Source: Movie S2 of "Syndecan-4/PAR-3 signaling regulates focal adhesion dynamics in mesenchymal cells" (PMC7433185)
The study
The authors use cultured astrocytes and fibroblasts to ask how Thy-1/CD90, a cell-surface protein that engages αvβ3 integrin and Syndecan-4 on astrocytes, affects cell adhesion and migration, and whether the adaptor protein PAR-3 has a part in this.

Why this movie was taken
It is the PAR-3 knockdown, Thy-1-treated condition in a set of four (control or PAR-3 siRNA, each with Thy-1-Fc or the control protein TRAIL-R2-Fc). DI TNC1 rat astrocytes were co-transfected with PAR-3 siRNA and mCherry-vinculin (red), which marks focal adhesions, the cell's contacts with the substrate. Cells were kept in 10 µM Nocodazole, which depolymerises microtubules, for 4 h. The drug was then removed (time zero), letting microtubules regrow, and Thy-1-Fc was added. Single-panel epifluorescence time-lapse, 30 min. The methods give one image per minute, but the file has 61 frames, so the frame interval is uncertain (about 30 s if the frames span 30 min evenly). No clock or scale bar is visible in the frames supplied.

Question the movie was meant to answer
In a cell with reduced PAR-3, what happens to the vinculin-marked focal adhesions after Nocodazole removal with Thy-1-Fc present, and when?

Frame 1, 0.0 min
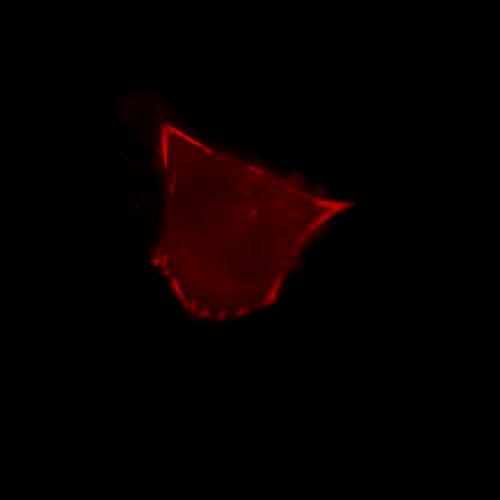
At time zero this astrocyte is probably under high contractile tension and is anchored almost entirely at its edge, as expected of a cell whose microtubules have been dissolved. Vinculin joins integrin-bound talin to actin and accumulates where adhesions bear load. Here mCherry-vinculin lines the two sharp corners as long, continuous adhesions running along the concave margins, where actin cables probably pull between anchor points. The rounded side carries shorter, separate adhesions, several pointing inward, while the interior holds mostly diffuse, unbound vinculin. Small blebs on the margin also fit strong contractility. A weakly labelled object, probably a neighbouring cell, lies just beyond the blunter of the two corners.

In other cells, losing microtubules releases GEF-H1, which activates RhoA and myosin II, so adhesions enlarge and persist. After washout, microtubules regrow toward adhesions and promote their disassembly, with integrin endocytosis, local proteolysis and local bursts of traction all proposed as steps [PMC11217342, PMC10720913]; adhesions can later reassemble. Thy-1, by engaging αvβ3 integrin and Syndecan-4, is known to stimulate FAK and RhoA signalling in astrocytes [PMC10720913]. PAR-3, a polarity scaffold linked to microtubule organisation and Rac regulation, may connect that signal to adhesion turnover.

The experiment asks whether these adhesions still dissolve and rebuild, and when, with PAR-3 reduced. Neither knockdown nor microtubules are visible, so this frame provides only the adhesion baseline.

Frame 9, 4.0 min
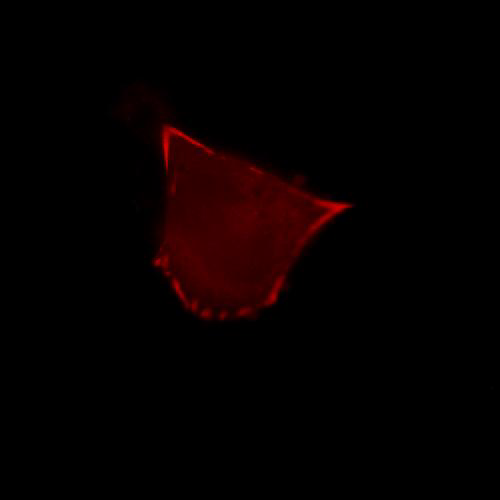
The astrocyte keeps its load-bearing adhesions essentially intact for the first four minutes after washout. The long vinculin plaques at both corners and the shorter adhesions around the rounded side hold their places and approximate lengths, and the corners do not retract, so tension and anchorage still appear balanced. Only a small interior vinculin spot fades within the first couple of minutes; it could be a minor adhesion or an aggregate, so it is weak evidence of disassembly.

The cortex is livelier. Blebs beside the pointed corner disappear by about 2 min, others come and go near the rounded side, and one is present again on the upper margin at 4 min. Such turnover fits pressure pushing membrane off the cortex, then actomyosin rebuilding and pulling it back, so contractility probably remains high.

In other cells, adhesion loss follows microtubule regrowth by several minutes, so this stability does not yet reveal an effect of reduced PAR-3.

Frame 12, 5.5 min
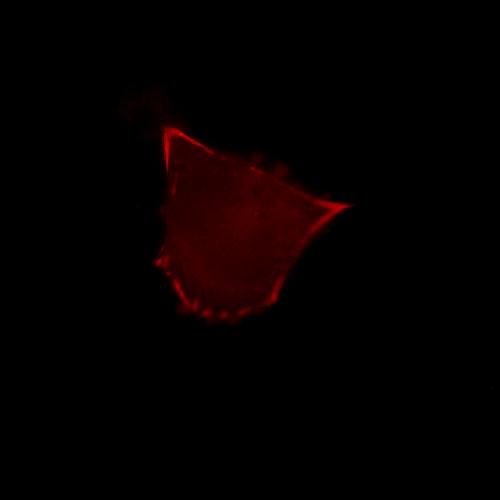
The astrocyte's cortex becomes more active while its anchorage holds. Blebbing spreads from essentially one site on the upper margin at 4 min to several by 5.5 min: that margin now carries a cluster, and others bulge just beyond the adhesions of the rounded side. They contain only faint, diffuse vinculin and no plaques, so they look like cytoplasm-filled bulges rather than new adhesive protrusions, although small ruffles cannot be excluded. Those on the upper margin arise where vinculin is sparse, perhaps because the membrane is less firmly held there.

This fits sustained or rising actomyosin pressure, or weaker membrane-cortex attachment. Thy-1 signalling to RhoA could contribute, as could RhoA activity left over from nocodazole, and this movie cannot separate them.

The corner plaques keep their length and position. One adhesion on the rounded side looks slightly thinner, too little to call disassembly. The cell has therefore not visibly begun to release its adhesions.

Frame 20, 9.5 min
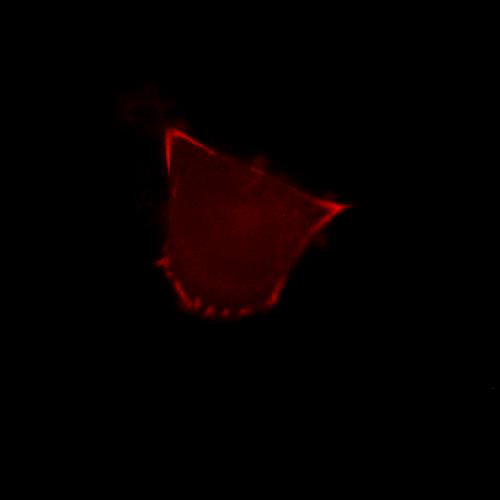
The astrocyte keeps its anchorage through 9.5 min while its cortex continues to bleb at shifting sites. Individual bulges swell and disappear within roughly a minute, then others form elsewhere: along the upper margin, beside both corners and, from about 7 min, on the flank next to the pointed corner. The rounded side is largely smooth by 9.5 min. This rapid turnover favours blebs over ruffles, and suggests that actomyosin keeps pressurising the cell while the cortex repairs each breach. Because blebs now also emerge beside the corner plaques, sparse vinculin no longer explains well where they form.

The corner plaques and the row of short adhesions persist with similar length and brightness, including the one that looked thinner earlier. One corner may have slipped inward very slightly, too little to call retraction.

In fibroblasts, adhesion loss is often under way by about this time after washout. Slow disassembly here could reflect reduced PAR-3, sustained RhoA activity or delayed microtubule regrowth; only the matched control condition could separate these.

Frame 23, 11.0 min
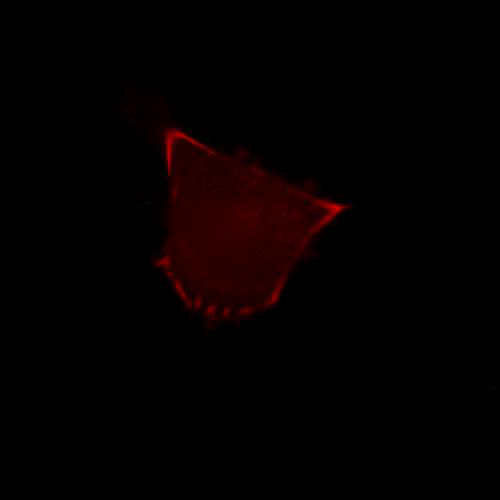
The astrocyte still holds its adhesions at 11 min, while its cortex keeps failing and being repaired at new places. The bulge at the middle of the upper margin shrinks as another rises beside it by 11 min. A separate bulge swells near the pointed corner at about 10.5 min and persists, and on the flank below that corner the bulging site shifts away from the corner. The rounded side, nearly smooth at 9.5 min, blebs again beyond its short adhesions. Contractile pressure therefore probably remains high, with no sign that the cell is relaxing.

The corner plaques and each short adhesion keep their positions and nearly the same length, so vinculin stays engaged where load is carried. Blebs emerging right next to intact adhesions suggest that local membrane-cortex detachment does not require loss of anchorage to the substrate. If microtubules have regrown, which this movie cannot show, they have not yet triggered visible disassembly here.

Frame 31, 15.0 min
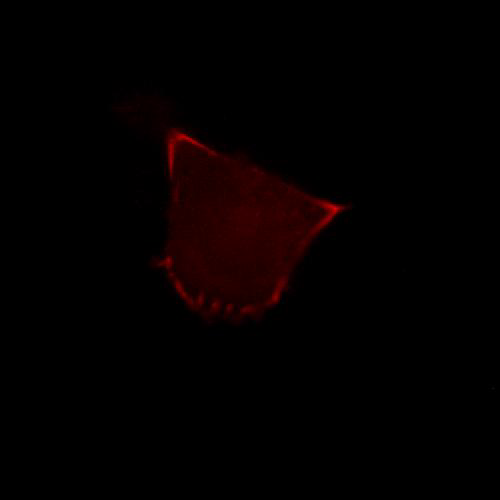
The astrocyte still has not dissolved its adhesions at 15 min, but they are now creeping inward. Since 11 min the short adhesions in the middle of the rounded side have moved furthest, the blunter corner about half as far, and the pointed corner hardly at all; such unequal displacement argues against simple drift of the field. Vinculin stays clustered as these sites shift, and the short adhesions keep their brightness relative to the cytoplasm. Sliding under actomyosin pull is the simplest reading, but it does not exclude regrown microtubules: in HT1080 cells, steering microtubules to an adhesion raises local traction, and the adhesion slides inward before it dissolves [PMC11217342]. The adhesion at the end of the rounded side nearest the blunter corner reaches outward as a faint strand at 15 min. The strand was shorter at 13 to 14 min, so a thin protrusion fits as well as a retraction fibre.

The cortex quiets unevenly. A bleb at the opposite end of the rounded side, toward the pointed corner, rises by 12.5 min and is nearly gone by 14.5 min, and the upper margin is nearly smooth by 15 min, yet small bulges persist beyond the short adhesions. So brief a lull is within the usual coming and going of blebs and does not show that contractile pressure is falling.

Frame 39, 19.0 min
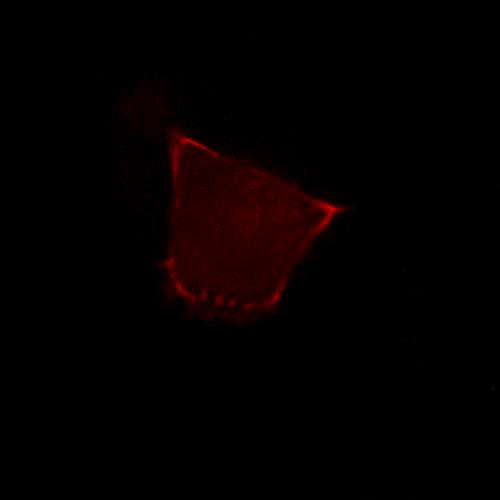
The astrocyte continues to pull its edge inward without dissolving its adhesions. By 19 min the blunter corner and the short adhesions of the rounded side have crept further toward the cell centre, and the pointed corner now shifts inward slightly too. This convergence supports contraction rather than field drift. Vinculin remains clustered at the moving sites, so the adhesions are probably sliding or remodelling under load. Some short adhesions look smaller, possibly through partial disassembly. Along the flank below the blunter corner, vinculin forms a thinner, more continuous line, perhaps redistributing along the tensed edge.

Blebs reappear on the upper margin by 15.5 min and on the flank below the pointed corner by 16.5 min, and both largely subside by 18.5 min. The rounded side keeps blebbing, with a larger bulge beside its end nearest the blunter corner around 17.5 to 18.5 min. Contractility therefore probably persists; whether reduced PAR-3 delays adhesion release still depends on the matched control.

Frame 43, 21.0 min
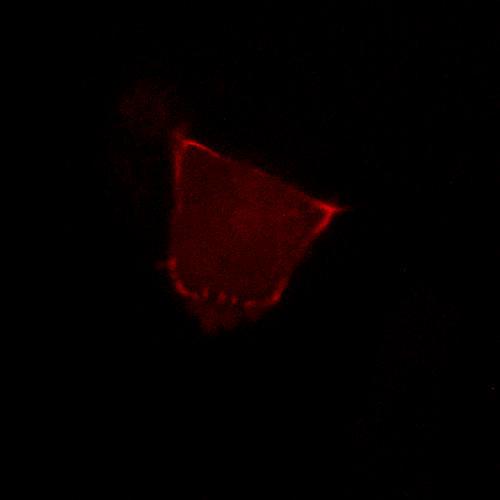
The astrocyte directs its blebbing to the rounded side, while its adhesions hold and keep creeping inward. Just beyond the short adhesions, a low fringe at 19 min breaks into several bulges by 19.5 min, and by 20 to 21 min one lobed protrusion reaches further out than before. It contains diffuse vinculin but no distinct plaques, so it is probably a cluster of successive blebs. A protrusive ruffle is possible, since the cluster outlasts the roughly one-minute bulges seen earlier, but it has not built visible new adhesions.

The blunter corner and its flank slide gradually inward, leaving faint vinculin outside the corner, and the short adhesions shift slightly the same way. The adhesion at the end of the rounded side still trails its outward strand. The pointed corner barely moves, with only a brief bulge on its flank around 19.5 to 20 min. Continued contraction best explains this combination. No plaque has dissolved, so clear disassembly is still absent at 21 min.

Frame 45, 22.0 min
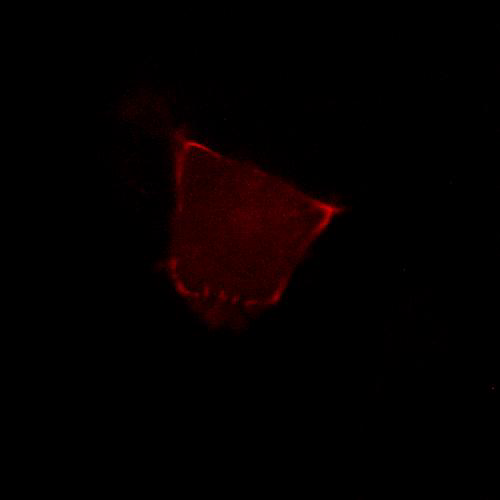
The astrocyte keeps its adhesions assembled at 22 min, while the membrane beyond the rounded side reshapes quickly. At 21.5 min the protruding lobes look more merged and the small lobe beside the far plaque has shrunk. By 22 min the cluster is fainter and reaches slightly less far, with its lobes redistributed. Reshaping within about 30 s, still without vinculin plaques in the protrusion, favours overlapping blebs that inflate and retract over a ruffle building new adhesions. Actomyosin pressure therefore probably persists, and the weakly attached cortex there may be failing repeatedly before it can fully recover.

The short adhesions behind this site keep their number and spacing, so they still anchor the edge. They look slightly dimmer, but so does the rest of the cell, so this is not evidence of vinculin loss. The blunter corner edges inward a little more and the pointed corner holds, continuing the slow, uneven contraction. Clear disassembly is still absent.

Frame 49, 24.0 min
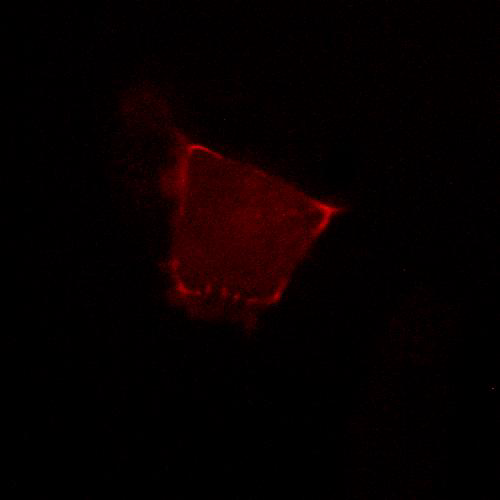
The astrocyte opens a second major blebbing site, on the flank below its blunter corner, while contraction continues and its adhesions hold. A bulge barely detectable at 22.5 min is clear by 23 min, reaches about its full extent by 23.5 min and persists at 24 min. It holds diffuse vinculin and swells directly outside the long plaque, so the membrane there has probably come away from the cortex while the integrin anchorage beneath stays engaged. Beyond the rounded side, the lobes level into a broad, low fringe by 23 to 23.5 min, then bulge again at both ends by 24 min, consistent with repeated cortical failure and repair under sustained pressure.

The blunter corner slides inward at least as fast as before, and by 24 min a faint vinculin-containing strand runs outward from it toward the weakly labelled neighbour, perhaps a retraction tail. The pointed corner almost stays put. The short adhesions keep their number and spacing. At the pointed corner the faint tail of the flank plaque has thinned, while its bright core keeps its length, so the plaque may be losing only its most weakly loaded part. No plaque has clearly dissolved by 24 min.

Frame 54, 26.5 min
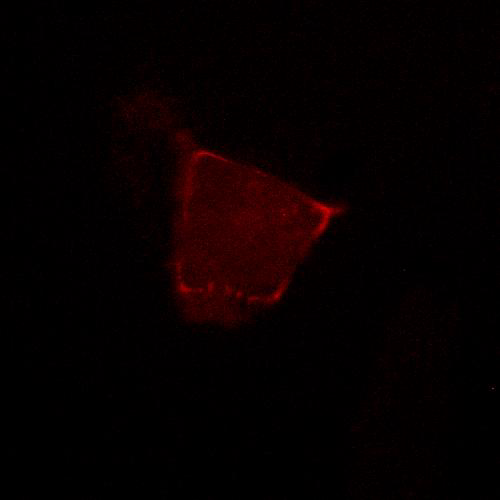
The astrocyte pulls its blunter corner inward faster, and the adhesion there begins to weaken while the pointed corner holds. From 24 to 26.5 min this corner travels well over twice as fast as it did between 15 and 19 min. Its vinculin, about 0.9 times as bright as the pointed corner's at 24 min, falls to about 0.7 by 26.5 min, so bleaching shared by both corners cannot explain the loss, although a local lift out of focus could. Faint vinculin-containing material outside the corner becomes more distinct, perhaps a retraction tail toward the neighbour or a small bleb.

The outer adhesion at the end of the rounded side nearest that corner thins from a blob to a narrow line, which also fits partial disassembly. The short adhesions keep their positions in the row, and the pointed corner's flank plaque keeps its bright core.

The cortex continues to fail and heal. The bulge below the blunter corner shrinks from 24.5 min and is largely gone by 25.5 min, so the cortex there has probably been rebuilt. Beyond the rounded side, separate lobes give way to a central bulge at 25 to 26 min, then merge into a broad apron by 26.5 min. The apron holds only diffuse vinculin, which favours overlapping blebs over newly anchored protrusion. Wholesale adhesion loss remains absent.

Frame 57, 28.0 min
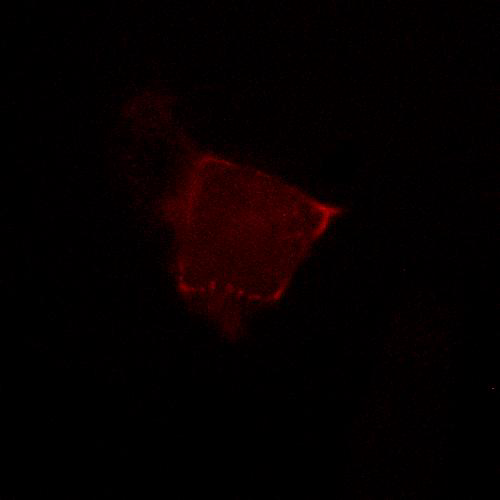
The astrocyte's hold weakens further at the blunter corner, while its other main adhesions persist. That corner keeps sliding inward quickly, and its vinculin, especially along the flank, becomes fainter and more diffuse, from about 0.7 to 0.6 times the brightness of the pointed corner between 26.5 and 28 min. The pointed corner stays bright and almost in place, so general bleaching cannot easily explain the loss. Vinculin may be leaving these adhesions as they slide, although the flank lifting out of focus would look similar. Speed and fading increase together, which fits an adhesion slipping as it loses its grip, but the order of cause and effect is not resolved. The material outside the corner also loses its distinct outline, so it was more likely a bleb or soft tail than a stable anchor.

The flank below this corner bulges again from 27.5 min, showing that the cortical repair was temporary. Beyond the rounded side, the apron narrows into a tapered projection that reaches further out by 28 min. It still lacks plaques, so pressure-driven blebbing remains likelier than anchored protrusion, though its pointed shape is less typical of a bleb. The short adhesions behind it keep their number and spacing, so disassembly, if real, is partial and late.

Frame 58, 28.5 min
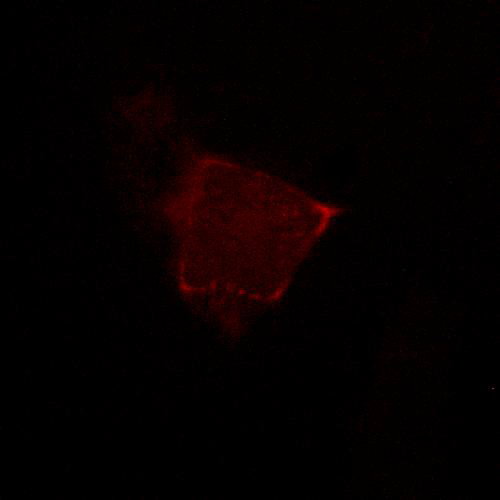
The astrocyte's flank below the blunter corner keeps losing its distinct vinculin line, while its anchorage elsewhere holds. The thin plaque still traceable there at 28 min now merges into a broader, diffuse band, and the bulge outside it becomes slightly brighter and better defined. Vinculin may be leaving the sliding adhesion for the cytoplasm, but a thicker bulge overlying the plaque would hide it in much the same way. The top of that corner and the pointed corner keep their vinculin, and the adhesion at the near end of the rounded side is at least as distinct as before, so neither bleaching nor general defocus explains the local change.

Among the short adhesions, one near the middle becomes fainter and less compact, but half a minute is too brief to call it disassembly. The projection beyond them persists, slightly dimmer and still without plaques, so pressure probably continues to fill it. Any adhesion loss remains local.

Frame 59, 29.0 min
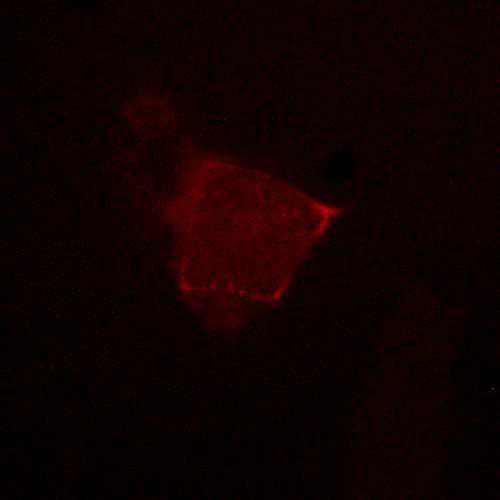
The astrocyte's blunter corner now seems to lose organised vinculin at its top as well as along its flank, while anchorage elsewhere mostly holds. The thin, sharp arc capping that corner at 28.5 min becomes broader and more diffuse by 29 min. The pointed corner stays crisp, and so does the plaque at the angle of the rounded side. Vinculin is probably leaving this sliding adhesion as its link to the substrate weakens, but a local lift of the edge out of focus could look the same. The whole field also brightens, so the brighter cytoplasm cannot be read as released vinculin.

The middle short adhesion that faded at 28.5 min is distinct again while its neighbour dims, so that fading was fluctuation and not disassembly. Beyond them, the tapered projection shortens and becomes blunter within about 30 s, still without plaques. This favours bleb retraction, with actomyosin pulling the membrane back. Possible adhesion loss therefore remains late and confined to the side of the cell that has slid, at the blunter corner and in the outer adhesion at the nearby end of the rounded side, now only a faint line.

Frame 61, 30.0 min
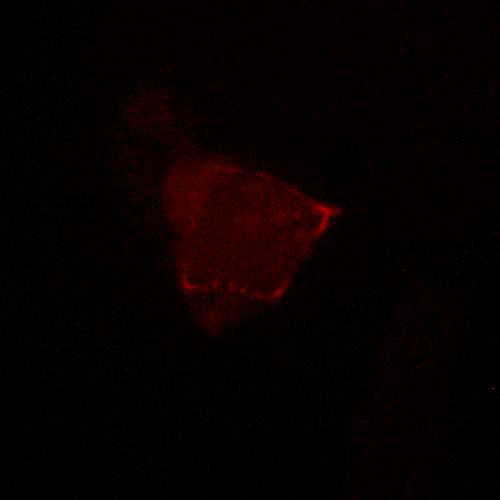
The astrocyte reaches 30 min with most of its adhesions still assembled, while its membrane gives way further around the blunter corner. The bulge on that flank widens through 29.5 min and by 30 min forms a broad swelling that reaches around the corner, filled with diffuse vinculin. Pressure is probably driving cytoplasm through a weakened cortex there, though an edge lifting off the substrate would look similar. The flank's plaque is barely traceable, but short vinculin segments remain along the adjacent upper margin, so the loss at the corner's top is partial, and the swelling may be hiding some adhesion beneath it.

The pointed corner, the plaques at both angles of the rounded side and the short adhesions between them persist, while the outer adhesion nearest the blunter corner has almost disappeared. The blunted projection beyond the short adhesions tapers again with its tip shifted toward the blunter corner's side, as expected of repeated blebbing.

In this cell, then, adhesions mostly slid inward, with late loss confined to the retracting side and no general dissolve-and-rebuild cycle. A control-siRNA cell given Thy-1-Fc behaved differently: it was pulling in by 4 min and lost most of its distinct peripheral adhesions by about 15 min as its footprint shrank by roughly 40%. That contrast fits PAR-3 being needed for fast turnover, but it compares single cells of different starting shape.

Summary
This astrocyte, coming out of microtubule loss, probably pulled with actomyosin against vinculin-rich edge adhesions. In other cells, regrowing microtubules dissolve such adhesions, which can later reassemble. Neither microtubules nor tension is visible here.

Through about 11 min the cell held its two corner plaques and the short adhesions of the rounded side nearly in place, while brief blebs came and went. By 15 min the blunter corner and the nearby rounded side were creeping inward, and the pointed corner moved far less. The blunter corner then accelerated: between 24 and 28 min it moved about three times faster than between 15 and 19 min, and by 28 min it had travelled about a fifth of the starting corner-to-corner distance. Blebbing concentrated beyond the short adhesions from 19.5 min and on the blunter corner's flank from 23 min.

Adhesion loss was late and local. The blunter corner's vinculin, about 0.9 times as bright as the pointed corner's at 24 min, fell to about 0.7 by 26.5 min and 0.5 by 28.5 min, and its flank lost its sharp line. The outer adhesion at the nearby end of the rounded side had almost gone by 29 min. The short adhesions shrank modestly but kept their row and their contrast, and the pointed corner lost only the faint tail of its flank plaque. Whole-field brightness changes do not explain such local differences; a local lift out of focus could explain part.

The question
In this PAR-3-knockdown cell with Thy-1-Fc, no abrupt, general adhesion loss followed nocodazole removal. The baseline pattern was largely intact at 11 min, adhesions slid inward by 15 min, and clear local loss began around 26 min, with no wave of reassembly.

The companion movies give a comparison, one cell per condition. The control-siRNA cell given Thy-1-Fc was pulling in by 4 min, had lost about 40% of its footprint and most of its distinct peripheral adhesions by 15 min, and showed no obvious reassembly by 30 min. With TRAIL-R2-Fc, both the control and the PAR-3 siRNA cells kept their outline and most adhesions. Thy-1-Fc thus coincided with retraction in both siRNA conditions, and retraction was slower and smaller with PAR-3 reduced. In 3T3 fibroblasts treated with the same dose and duration of nocodazole, adhesions disassembled by 15 min after washout [PMC2270904]. All this fits a need for PAR-3 in fast turnover, but the cells differ in starting shape and adhesion pattern and knockdown is not visible. Each of the 61 frames differs from the one before, so at one image per minute all these times would double.

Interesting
First, the cell retracted asymmetrically, the blunter corner giving way faster and faster while the pointed corner held. In HT1080 cells, microtubule targeting raises local traction, and the adhesion slides inward before dissolving [PMC11217342], so sliding could itself be a slow form of microtubule-driven release. Unequal adhesion strength, contact with the faint neighbour or emerging polarity could also cause it. I am sure of the asymmetry and unsure of the cause. Traction force microscopy with tracked microtubule tips would test it.

Second, the membrane bulged repeatedly just outside intact adhesions. Cortical pressure may be released where membrane attachment is weak, although late, broad swellings could be ruffles or a lifting edge. I am moderately confident of blebbing. Imaging membrane, actin and ezrin, with and without blebbistatin, would separate these.

Third, fading and speed rose together at the blunter corner. An adhesion may slide faster because it loses vinculin, or lose vinculin because it is dragged. My confidence in the order is low. TIRF imaging of vinculin with a tension sensor, and PAR-3 rescue, would show which comes first and whether PAR-3 changes it.

